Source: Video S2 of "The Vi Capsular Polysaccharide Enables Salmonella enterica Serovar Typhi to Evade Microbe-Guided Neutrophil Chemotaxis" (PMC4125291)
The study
The authors use single-cell experiments to compare how neutrophils respond to different bacteria, including Salmonella Typhimurium, Salmonella Typhi and Escherichia coli, and test what serum and bacterial surface components do in this.

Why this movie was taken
It is the Salmonella Typhimurium case with human neutrophils in untreated (not heat-inactivated) human serum. An initially quiescent neutrophil from human blood is held by suction at the tip of a glass micropipette (inner diameter 2-3 µm). Bacteria are held by a laser optical trap (laser tweezers), which is not itself a visible marker, and are brought stepwise close to the cell. The medium is a salt solution with serum (10% autologous serum in the general protocol). At the end, suction is relieved and the neutrophil is released. Single greyscale transmitted-light view, no fluorescent marker. No clock or scale bar is printed in the frames seen; frame interval and pixel size are not given. Many frames appear to be duplicates.

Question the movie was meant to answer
Does a human neutrophil respond to nearby Salmonella Typhimurium in serum, and if so how?

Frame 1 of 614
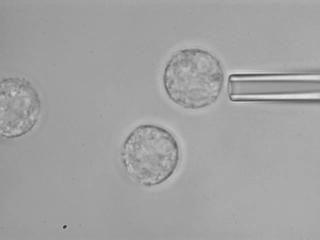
The neutrophils here are at rest: all three are round and smooth-edged, without a leading lamella or trailing uropod, so their cortical actin is probably an even, contractile shell under a wrinkled membrane reserve. Their grainy cytoplasm fits densely packed granules, and the paler, smoother areas inside are probably lobes of the segmented nucleus, seen only through refractive differences. One cell lies just off the micropipette mouth and, with no membrane tongue drawn into the bore, has not yet been caught.

In other work, serum complement reacts with bacterial surfaces, depositing C3b/iC3b and releasing the small, diffusible fragments C3a and C5a. Neutrophils sense C5a and bacterial formyl peptides through G-protein-coupled receptors, which steer actin polymerisation toward the source; complement and Fc receptors then support uptake on contact. Holding a non-adherent cell away from the bacterium separates these steps, because a protrusion formed before contact must be driven by something that diffuses.

The experiment asks whether Salmonella Typhimurium in active serum provides such a signal. The small dark body far from the cells could be a bacterium or debris; one frame cannot tell. No cell shows polarity toward it, so this is the quiescent baseline for judging any later response.

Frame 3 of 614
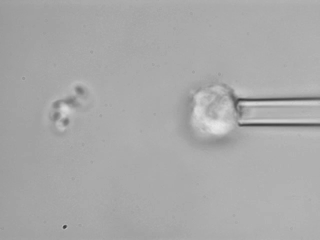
The neutrophil is now held at the pipette mouth, facing a small clump of bodies about two cell diameters away. These are probably Salmonella held together in the trap, perhaps also stuck to one another by serum antibody. The abrupt change of scene suggests a cut, so this interval gives no response time.

The held cell is still roughly round and has no pseudopod toward the bacteria, so any complement fragments or formyl peptides reaching it have not yet produced visible polarity. Its outline looks lumpier than at rest. That could be early, undirected actin ruffling, but the cell is also blurred at this focus, so I would not call it activation. Suction seems to draw in little membrane at the mouth, which fits a cortex still under tension.

Correction: the dark body noted earlier stays in exactly the same place although the scene has changed, so it is probably dirt in the optics, not a bacterium.

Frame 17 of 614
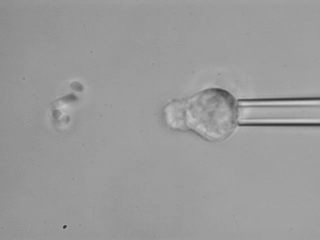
The neutrophil has polarised and is pushing a broad pseudopod toward the Salmonella while still separated from them by more than a cell diameter. Small ruffles appear first on the bacteria-facing edge. They give way to a blunt lobe, which then lengthens more slowly and narrows at its base. The bacteria stay essentially in place, so contact cannot be the trigger; a diffusing signal is the likely one, probably C5a or related complement fragments, though formyl peptides would look the same here.

The lobe is paler and less grainy than the body, as expected if Rac- and Arp2/3-driven actin meshwork fills it and excludes granules and nucleus. A pressure-driven bleb is less likely, given the ruffled start and lumpy margin. Because the bacteria lie opposite the pipette, a directional bias from holding the cell is not yet excluded.

The lumpiness I hesitated over earlier may indeed have been early ruffling.

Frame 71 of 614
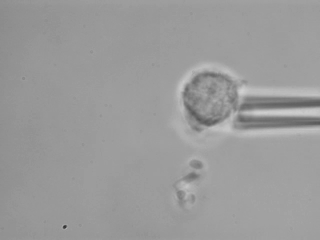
The neutrophil appears to be retargeting its front after the Salmonella are repositioned to a different side of it. It first elongates the original pseudopod; then most of the grainy body passes through the narrow neck into a broad, ruffled front, leaving a small rear at the pipette. That suggests actin-driven advance with myosin II squeezing the rear, as in crawling cells, though suction and flow could contribute. The front also leaves the pipette's focal plane, so apparent size here is unreliable.

With the bacteria now to its side, the cell rounds up, the old edge loses its ruffles, and a small lobe emerges on the bacteria-facing side, still without contact. If it grows, this would favour a diffusing cue over the pipette bias I worried about, with Rac activity probably shifting to newly stimulated receptors.

The clump crosses the field while the pipette stays put and keeps the same arrangement throughout, as expected if its bacteria adhere to one another and travel as one body in the trap.

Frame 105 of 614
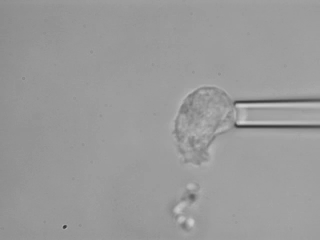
The neutrophil has built a new front toward the repositioned Salmonella, so the lobe I was unsure about was real retargeting. It swells into a rounded cap set off by a furrow, spreads into a pale, ruffled lamella, and then the furrow fades as the grainy body elongates behind it. The cell ends bent, tapering to a ruffled tip within about half a cell diameter of the bacteria, still without contact.

This front points roughly across the pipette axis and keeps remodelling while the pipette is nearly still, so holding bias or drag explains it poorly. A diffusing attractant fits better, with receptors probably redirecting Rac and Arp2/3 activity to the newly facing edge and myosin II helping the body follow. The smooth early cap may have included some pressure-driven bulging before actin ruffles took over.

Only a short membrane tongue sits in the pipette, so suction is not drawing the cell in despite this activity, probably because its cortex remains tense.

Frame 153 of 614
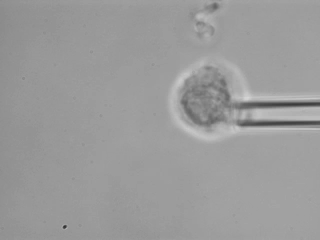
The neutrophil has reversed its polarity to follow the Salmonella, now held on the opposite side. Its old front does not stop at once: it spreads a pale, ruffled lamella as the bacteria are moved away and stays ruffled after they reach the other side. This lag probably reflects lingering attractant or self-sustaining Rac activity. The old front then smooths and draws back as the cell rounds, and a thin lamella on the newly facing edge thickens into a ruffled cap marked off by a furrow, again without contact.

The cell does not steer its old front round in a U-turn; it dismantles it and builds another from its former back and flank. Its receptors there evidently remain responsive, and polarity is not locked. Because the cap grows while bacteria and pipette are nearly still, flow or fixed holding bias is now a poor explanation, though C5a and formyl peptides remain indistinguishable. The final narrowing of the cap is uncertain because the cell is out of focus.

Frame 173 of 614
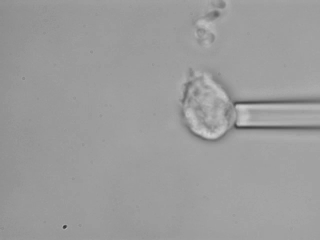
The neutrophil keeps its front facing the Salmonella and turns it from a narrow protrusion into the tapered end of the whole cell. With better focus, the narrowing I doubted proves real: a small pale tuft with fine, changing projections sits on a round, grainy body, then becomes a blunt cone. That fits a granule-excluding actin meshwork made through Rac and Arp2/3, with ruffles or microspikes at its edge. Grainy cytoplasm then fills the cone, the furrow disappears and the body becomes egg-shaped. Protrusion thus comes first and the cell contents follow, probably helped by myosin II contraction behind.

By the end, ruffling covers the tip and spreads down the flank away from the pipette, perhaps because the held side is less free to protrude. The bacteria stay nearly still until a small late shift toward the cell, and a clear gap remains, so the front is sustained without contact. Only a short tongue stays in the pipette.

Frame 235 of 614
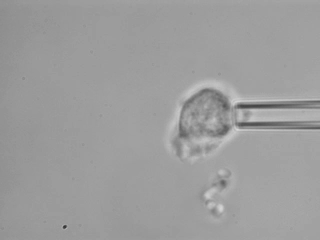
The neutrophil reverses its polarity a second time after the Salmonella are carried from its front to the opposite side, so the first reversal was not a one-off. Before the move it pushes out a ruffled cap, which persists as the bacteria leave and narrows to a spiky tuft.

With the bacteria settled on the new side, a small ruffle rises on the rear flank while the old front still stands, so the two briefly coexist. The old front then collapses quickly, the body rounds, and the new ruffle spreads into a pale lamella across the bacteria-facing side, still without contact. This order suggests competition: fresh receptor input starts a second Rac and Arp2/3 site, which probably draws actin machinery or membrane from the first. Dismantling therefore need not come before rebuilding, as I implied earlier.

The new front starts off-target, away from the pipette. Holding may hinder protrusion near the mouth, or the cell may have sensed the bacteria passing that flank.

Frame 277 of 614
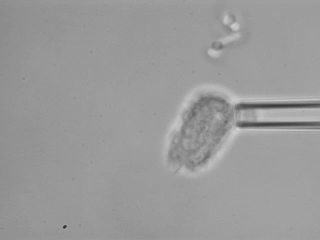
The neutrophil first aims its new front at the Salmonella, then keeps it after they are carried away. The off-target lamella narrows into a ruffled cap facing the bacteria across a gap, so the earlier offset was not a fixed effect of holding. As before, Rac- and Arp2/3-driven actin probably builds this pale cap first. The furrow then fades as grainy cytoplasm fills it and the cell becomes an oblong about one and a half times as long as wide, probably aided by myosin II.

The bacteria leave during this filling, yet the front stays ruffled and swings away from the pipette. By the time they reappear on the opposite side, the old end is still ragged and the cell still elongated, with no clear protrusion toward them. Residual attractant or self-sustaining polarity could explain this lag.

The clump returns turned round, so it can rotate freely, as a trapped body would.

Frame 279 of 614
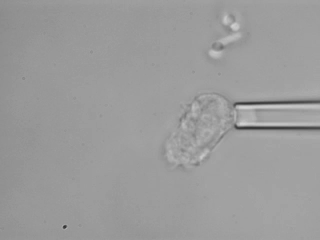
The neutrophil still carries its old polarity, pointing away from the Salmonella, and has not visibly begun a front toward them. Most of the apparent change here comes from refocusing, but the sharper view confirms what the cell is doing. Its far end is lumpy with fine projections, and ruffles run up the flank away from the pipette, so Rac- and Arp2/3-driven actin is probably still active there.

The bacteria-facing edge, by contrast, is a smooth, rounded contour without a lamella, even though the clump is less than a cell length away and almost still. Attractant has perhaps not yet built up enough on this side to outcompete the established front. The straight edge running from the pipette mouth along the other flank suggests membrane stretched between the holding point and that front. The tongue in the bore is now about as long as the bore is wide, longer than when the cell was first held, so steady suction may be slowly drawing in spare membrane as the cell repeatedly remodels its cortex.

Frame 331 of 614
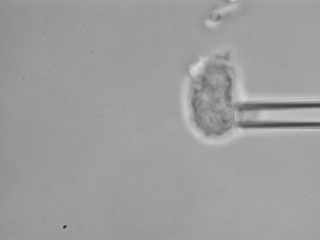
The neutrophil reverses its polarity for a third time, so the smooth edge I saw facing the Salmonella was a delay, not a loss of responsiveness. The new front comes first. A ruffle stands up where the already active outer flank meets the bacteria-facing side while the old front is still fully extended; it spreads across that side as a cap, and only then does the old front shrink to a blunt corner. This order fits a second Rac and Arp2/3 site outcompeting the first, and starting from a flank that was already ruffling may have been easier than starting from the smooth edge.

Slower remodelling follows. A furrow sets the cap off, its ruffles fold around a cleft, and grainy cytoplasm then moves up behind as the body elongates. The old front persists as a small pointed tag at the new rear, probably membrane left after actin collapse, and then is absorbed into a smooth contour. Myosin II contraction there probably helps.

The bacteria are drawn back early and then held nearly still, yet the front keeps ruffling toward them across a gap, so contact is again unnecessary. The final frame is defocused, so the apparent thinning of the tip is uncertain.

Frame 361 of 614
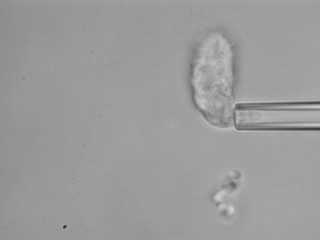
The neutrophil drives its front further toward the Salmonella, then keeps that polarity after they are carried to its other side. The thinning of the tip I doubted at frame 331 was a focus effect: the front spreads as a broad, pale lamella, then splits into several petal-like folds and a fine spike. This is probably Rac- and Arp2/3-driven actin sheets with some bundled filaments. The front and pipette come into focus separately, so the lamella probably extends out of the pipette's plane.

Grainy cytoplasm then moves forward, the boundary between cap and body fades, and the cell becomes about twice as long as wide, with a smooth rear. Myosin II contraction there probably helps.

The bacteria leave while the front is still lumpy. Once they reappear behind the cell and approach, the old tip becomes blunter and less ruffled, perhaps an early loss of actin drive. No lamella has yet formed facing them, so the lag after a switch recurs.

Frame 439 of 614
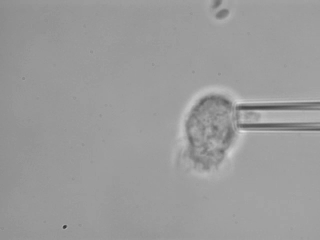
The neutrophil reverses its polarity for a fourth time, repeating the lag and then the quick switch. Its old front first narrows to a tapered, bent tip and the cell shortens while the bacteria-facing edge is still smooth, so here weakening precedes any visible rival. That fits loss of attractant support or global inhibition better than competition alone. A thin pale crescent then appears toward the nearly still Salmonella while a small tuft of the old front remains, so the two still overlap briefly. The tuft then disappears, the body rounds, and ruffles cover the new side, again without contact.

The new front stays unsettled. It spreads as a pale lamella with spikes, strongest away from the pipette, then a small lobe ruffles right beside the mouth before a broader cap forms. Rac and Arp2/3 activity is probably wandering between sites within the stimulated side. Protrusion beside the mouth weakens my suggestion that holding hinders it there.

Finally the bacteria are moved behind the cell, but its ruffles persist on the old side, as in earlier switches. Grainy cytoplasm has only begun to enter this front, and the body is still rounded.

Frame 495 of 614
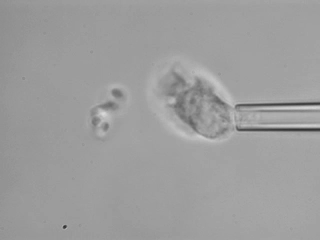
The neutrophil reverses its polarity for a fifth time, this time passing through an almost unpolarised state. Its old front shrinks to a pointed flap and then a small flank ruffle, leaving a nearly round cell with a smooth edge facing the nearby Salmonella. Collapse before any visible rival again favours lost attractant support or global inhibition over simple competition.

A pale, granule-poor tuft then appears toward the bacteria, probably built by Rac- and Arp2/3-driven actin, while ruffles persist on the flank away from the pipette. Grainy cytoplasm soon fills the tuft, making a thick, spiky column behind which the body narrows, probably helped by myosin II. It stops short of contact.

The column begins to lean away from the pipette, by roughly 15 degrees, before the bacteria are carried to the side opposite the pipette; during and after that move it swings further, and the elongated cell ends pointing between their old and new positions with its front still ruffled. The early lean cannot be a response to the move, so only the later part of this turn could be steering of an existing front, and drag during the move could also have swung it.

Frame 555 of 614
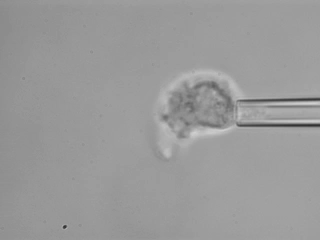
The neutrophil re-aims at the Salmonella once more and then makes its first clear contact, apparently beginning to engulf them. Its existing front first stays ruffled, splitting into separate spiky folds without turning much further, so my suggestion of steering gains little support. The bacteria are then brought close beside its flank, and the old front smooths into a blunt cone. A thin pale lamella rises on the bacteria-facing flank while a narrow gap still separates them. A brief touch as it first thickens is not excluded, but the lamella keeps growing into a thick, ruffled lobe after the bacteria are drawn back across a clear gap. The lobe therefore begins as another chemotactic front, probably Rac- and Arp2/3-driven, rather than as a reaction to sustained contact.

When the bacteria are brought in again the lobe overlaps the near end of the clump and the old front collapses. Only the far end then remains exposed, and it moves closer to the cell, as expected if the neutrophil is drawing the bacteria in, although the trap could also push them. C3b/iC3b and antibody on the bacteria probably engage complement and Fc receptors, turning the protrusion into an actin-driven phagocytic cup. Cup closure is not yet visible.

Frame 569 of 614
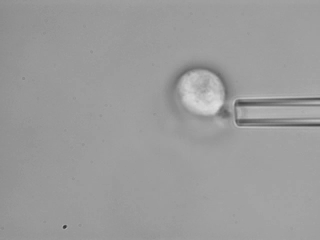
The neutrophil gives up its thick lobe and rounds up around its contact with the Salmonella, then comes free of the micropipette. The lobe's folds draw in quickly and the outline smooths to an oval. Several bright bodies lie against the cell edge for a moment, so more than one bacterium is still outside; the far end of the clump then stalls, joined to the cell by a hazy patch. Actin drive is probably fading in the lobe as myosin II tension pulls the cup and its cargo inward. Uptake is incomplete here, and my reading of engulfment remains provisional.

Once suction is presumably relieved, the bore looks empty and the cell floats just off the mouth, lifted out of focus. A small dark tuft on its pipette-facing side, separated from the glass by a narrow gap, is probably the released membrane tongue, not yet resorbed, though bacteria on a cell that has rotated could look the same.

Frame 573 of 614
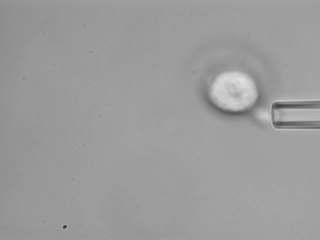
The neutrophil follows the withdrawing micropipette over almost the same distance, but it is probably carried along rather than tethered. The small tuft on its pipette-facing side stays apart from the mouth at first, with a narrow clear gap, and only later lies against the blurred edge of the glass, so it is not obviously stuck there. Residual flow toward the bore, or movement of the surrounding fluid, would explain the shared motion. The tuft is about as wide as the bore, which fits a tongue of membrane and cortex moulded inside it, but a bacterial clump of that size is not excluded.

The tuft switches from dark to pale as the body tips or changes depth, so this is a focus effect rather than a change in its contents. The body looks like a smooth oval, but it lies well out of the focal plane and may be seen end-on, so I cannot say whether its front has stopped ruffling. No exposed clump can be identified, and this view does not show whether uptake is complete.

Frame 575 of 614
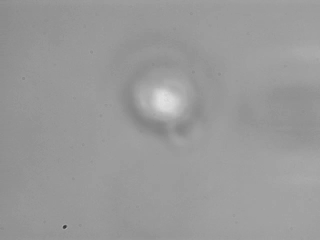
The neutrophil is clearly free of the micropipette, and the small tuft has gone with it. A wide gap separates the body from the blurred pipette mouth. The tuft stays beside the body at roughly the same distance, a little further round its edge, as if the cell had rotated slightly, so it belongs to the cell and not to the glass.

The tuft is most likely the membrane tongue moulded in the bore, kept by its actin cortex and not yet resorbed. In the companion recording with heat-inactivated serum, a released neutrophil that had stayed round carries a similar knob where the pipette had held it. Bacteria still held in an unfinished phagocytic cup remain possible. The return from pale to dark is a focus effect and does not decide between them. Cell and pipette are both far out of focus, so neither new ruffling nor completed uptake can be judged, and the displacement need not be active migration.

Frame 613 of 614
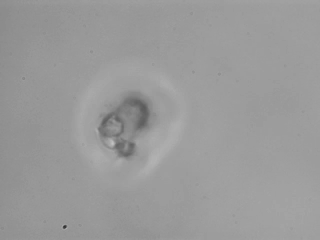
The freed neutrophil is still polarised and keeps remodelling its front without suction. It first appears as a round body with the tuft on a short stalk, then, after passing out of focus, as an elongated, grainy cell with pale ruffles at the end away from the tuft; the round view was therefore probably end-on. The ruffled end spreads into a folded cap with the body narrowing behind it, and the cell finally appears bent or tipped, with a rounded lobe and a separate dark tuft. Rac- and Arp2/3-driven actin is probably still active at this end, so holding is not needed to sustain it; lingering attractant or receptor signalling from contacted bacteria could be.

The earlier tuft now sits at the rear as a small knob, ending closer to the body than at first, which fits a membrane tongue becoming a tail remnant and perhaps being resorbed.

One or more small round bodies, about a sixth of a cell diameter wide, ride at the ruffled front for much of the sequence. They could be bacteria seen end-on, at the surface or in cups, or folds and vesicles of the ruffles themselves. No free clump is seen, but with these bodies unexplained completed uptake remains unproven. The cell shows little net travel, and its final turn may be passive tumbling.

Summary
In other work, serum complement reacts with bacterial surfaces and releases diffusible C5a. Neutrophils sense C5a, as well as bacterial formyl peptides, and build actin at the stimulated edge. Here the neutrophils start round and smooth (frame 1). Once held near Salmonella, one cell ruffles and extends a pseudopod toward them without contact (frames 3–17). It retargets when they are moved (71–105), then reverses polarity five times as they are carried around it (by 153, 235, 331, 439 and 495). Each time, the old front lingers and collapses and a pale, granule-poor cap forms facing the bacteria. Grainy cytoplasm usually follows. Rac, Arp2/3 and myosin II probably drive these steps, but none is labelled. When the bacteria are brought beside the cell it starts another lobe across a narrow gap, which then overlaps the clump (by 555), suggesting that uptake has begun. The cell rounds, leaves the pipette (569–575) and is still polarised and ruffled when free (613). Without a frame interval, real durations are unknown.

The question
Yes: this neutrophil responds to nearby Salmonella Typhimurium in serum by protruding toward them before contact. The movie answers this clearly for one cell. The first pseudopod (frame 17), the retargeting (105) and the repeated reversals (153, 235, 331, 439, 495) show that the front follows the bacteria's position, which argues against spontaneous polarity or fixed pipette bias. A diffusing attractant is the best explanation. This movie alone cannot separate C5a from formyl peptides. In the companion recording with heat-inactivated serum (Video S5), the held neutrophil stays round while S. Typhimurium are kept within about half a cell diameter on several sides, changing only once they touch it. That favours a heat-labile serum factor such as complement, though it is also one cell and fewer bacteria are trapped there. Phagocytosis is only partly answered: contact and apparent engulfment begin by 555, but several bacteria are still outside before release, and small round bodies at the freed cell's front leave completed uptake unproven (569–613).

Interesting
1. The neutrophil reverses by dismantling one front and building another rather than making a U-turn (153, 331). In neutrophil-like cells in channels, weakly polarised cells can be reversed by receptor input at the rear, whereas myosin II makes a strong rear refractory (PMC8595366). Without a substrate this rear may stay weak. I am fairly sure of the pattern, not the cause. Test: image a Rac biosensor in a neutrophil-like line, with and without adhesion.

2. The old front outlasts the bacteria's departure (279, 361, 439), and the order of the switch varies. Sometimes the new front rises while the old one still stands (235, 331); sometimes the old one weakens first (439, 495). Lingering attractant, competition or global inhibition could explain this, and membrane tension limits secondary fronts in neutrophils (PMC4900667). I am fairly confident of the order, less of the cause. Test: switch C5a microjets at known times, and alter membrane tension.

3. Granule-poor caps form first, and grainy cytoplasm fills them later (173, 331). Actin may initially exclude granules, with myosin II then moving them forward. I am confident of the sequence, less of the mechanism. Test: label actin and granules, then inhibit Arp2/3 or myosin II.

